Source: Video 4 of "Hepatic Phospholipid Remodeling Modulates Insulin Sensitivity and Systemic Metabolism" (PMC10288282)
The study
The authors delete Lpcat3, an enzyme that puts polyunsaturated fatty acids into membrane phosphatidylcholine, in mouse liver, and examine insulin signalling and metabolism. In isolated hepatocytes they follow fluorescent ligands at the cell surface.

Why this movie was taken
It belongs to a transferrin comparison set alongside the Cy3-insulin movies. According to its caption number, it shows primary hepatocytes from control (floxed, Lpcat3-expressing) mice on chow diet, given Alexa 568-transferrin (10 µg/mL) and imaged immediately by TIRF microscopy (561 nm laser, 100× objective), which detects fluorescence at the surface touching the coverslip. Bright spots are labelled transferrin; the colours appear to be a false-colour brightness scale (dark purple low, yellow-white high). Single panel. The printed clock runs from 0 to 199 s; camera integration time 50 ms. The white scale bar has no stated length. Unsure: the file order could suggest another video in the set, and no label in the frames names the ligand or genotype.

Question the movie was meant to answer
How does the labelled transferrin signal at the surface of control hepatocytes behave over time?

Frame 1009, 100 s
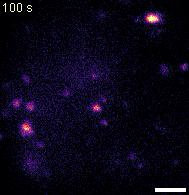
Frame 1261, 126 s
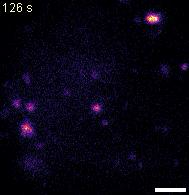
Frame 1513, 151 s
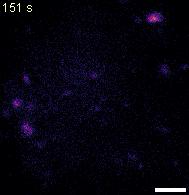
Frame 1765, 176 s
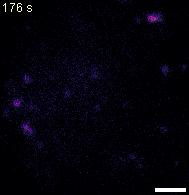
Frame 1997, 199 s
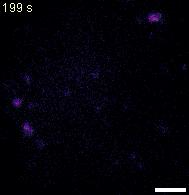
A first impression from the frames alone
A wide, blurred patch persists for over two minutes, then disappears as a unit, suggesting a deep, out-of-focus emitter. Seen: a patch several times wider than the sharp sites is present from 0 s, still visible at 131 and 136 s, very weak at 142 s and essentially gone at 148 s. Its neighbours do not vanish with it. Established: an object within the thin evanescent layer should be nearly in focus, so a spot this wide is either an extended cluster or a defocused body deeper in the cell. Inference: loss of the whole patch within about 6 s, after long slow fading, fits one defocused body better than many independent membrane molecules. If so, excitation reaches beyond the evanescent layer, and a vesicle need only sink slightly to blur rather than vanish. That would change how every drop and diffuse residue here is read. A flat clathrin plaque or an endosome cluster that disperses remains possible.

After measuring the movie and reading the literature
Wide blurred glow collapses as one unit
In one film of labelled transferrin on a mouse liver cell, a blurred patch fades slowly for 138 seconds and then loses most of its remaining excess light across its whole width in about one second, which fits one large or out-of-focus body better than many surface molecules leaving one by one; what makes it collapse is untested.

Limits first. Depth and cause could not be tested: there is no z-stack, angle series, laser-dose series or unlabelled control. The best available test of cause, a cloud of released dye, is strong in 1 event and does not hold for most.

Seen. One soft round glow near the lower left edge of one cell fades with its surroundings for 138 s and then collapses. The trace stands at 21-22 up to frame 1377, falls to 14.2 at 1381 and 11.6 at 1385, and settles near 9: 1.2 s for most of the fall, sharper than the 6 s seen in stills. It is the only step in the trace, and 8 of 8 sectors fall within one sampled interval of each other. The light lost forms a smooth round image, sigma about 8.4 px against 1.5-3.4 px for compact sites. Neighbours, drift and saturation do not explain it. A faint residue stays.

What it supports. The first reader's refutation, a gradual or piecemeal decline, did not occur, so independent membrane molecules are unlikely and one body is favoured. Defocus is somewhat more likely than a truly large body, but a blurred disc fits better than a Gaussian, as a vacuole would. If defocused, some excitation reaches beyond the evanescent layer; this is inference. The claim that vesicles sink and blur gets no support: width shows no trend before the collapse.

How general. Two other wide patches, in 2 of 5 opened movies, also fall across 8 of 8 sectors within two sampled frames. Abrupt losses of any width number 10 here and 79 in the five others, with no upward step in any movie. Many broad regions do not step: in S3, 6 of 7.

Cause, untested. At frame 1317 a compact site gives off a one-frame cloud, about 6 SD at 12-25 px, while total light rises by a quarter. But a distant region rose too (2.9 SD), only 6 of 79 events pass 3 SD against 3 of 76 random times, and the patch reaches at most 2.4 SD. Rupture, exocytosis and a quick move away all remain.

Context. The paper shows this cell every 50 s (Fig. S4D), and its Methods call the spots single diffraction-limited surface molecules; the passages and figures opened mention neither patch nor steps. Sudden light-triggered loss at single endosomes is published for peptide-dye carriers (PMC4685267), and a non-lytic conjugate did not do it. The modest lesson is that a sudden loss in such films need not be endocytosis.

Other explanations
1. Extended membrane cluster or plaque dispersing: 8 of 8 octants fall within 0.4 s of each other and no substructure is seen; 10%. A cluster behaving cooperatively is not excluded. 2. Body moving away or sinking: no change of width or centre before the fall and residue stays, but a move within 1.2 s is not excluded and the brief widening at 1381 would also fit it; 20%. 3. Exocytosis, contents released outside: burst and cloud would look like rupture; 15%. 4. Compression, threshold, focus or laser jump: neighbours continuous, no drift jump, no saturation, 0 upward steps in 6 movies; under 3%. 5. Ordinary bleaching: accounts for the slow fade shared with the background, not for the step; under 5%. 6. Unknown or collective loss of fluorescence inside an intact body (including autofluorescent lysosome/lipofuscin, which cannot be tested without an unlabelled control): about 20%.

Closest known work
Nearest: PMC4685267 (passages read): under light, cargo fluorescence at single endosomes suddenly falls within seconds with dispersion, while Alexa546 carrier stays at the site. Same: sudden loss per body, residue. Differs: Tat-protein-dye carrier, CHO cells, not TIRF, and release was demonstrated there, not here. PMC3056768 (passages read): TMR-TAT escapes individual endosomes after a few hundred ms at 560 nm; equally endocytosed TMR-K9 did not, which counts against assuming that any red-dye conjugate does this. PMC5766568 (passages read): TMR and Alexa555 octaarginine conjugates relocate from endosomes on irradiation, Alexa488 does not. PMC4285862 (passages read): notes propagating light deeper than the evanescent field where refractive index varies. PMC5525284 (abstract only): TIRF model of vesicle fusion. What is left as new: a unit-like collapse of wide bodies in hepatocyte transferrin/insulin TIRF films, as a description of 3 patches; no such report was found in the searches made.

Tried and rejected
Drift, repeated frames, saturation, focus jump: none explains the step. Step-scan control: 0 upward steps in 6 movies. Release halo: negative over three post-step frames; on the single transition frame weak in pooled data, strong in one event; not claimed as general. S2 was read by plain brightness, as its colour scale did not invert well, and was left out of the last halo test. The central dip in the S5 loss image surrounds a persisting sharp spot and was not read as a defocus ring. The broad-region list of a check includes compact clusters, so 22 of 59 is not a rate for true wide patches. Micrometre sizes would need the 31 px bar to be 5 um, which is not stated.

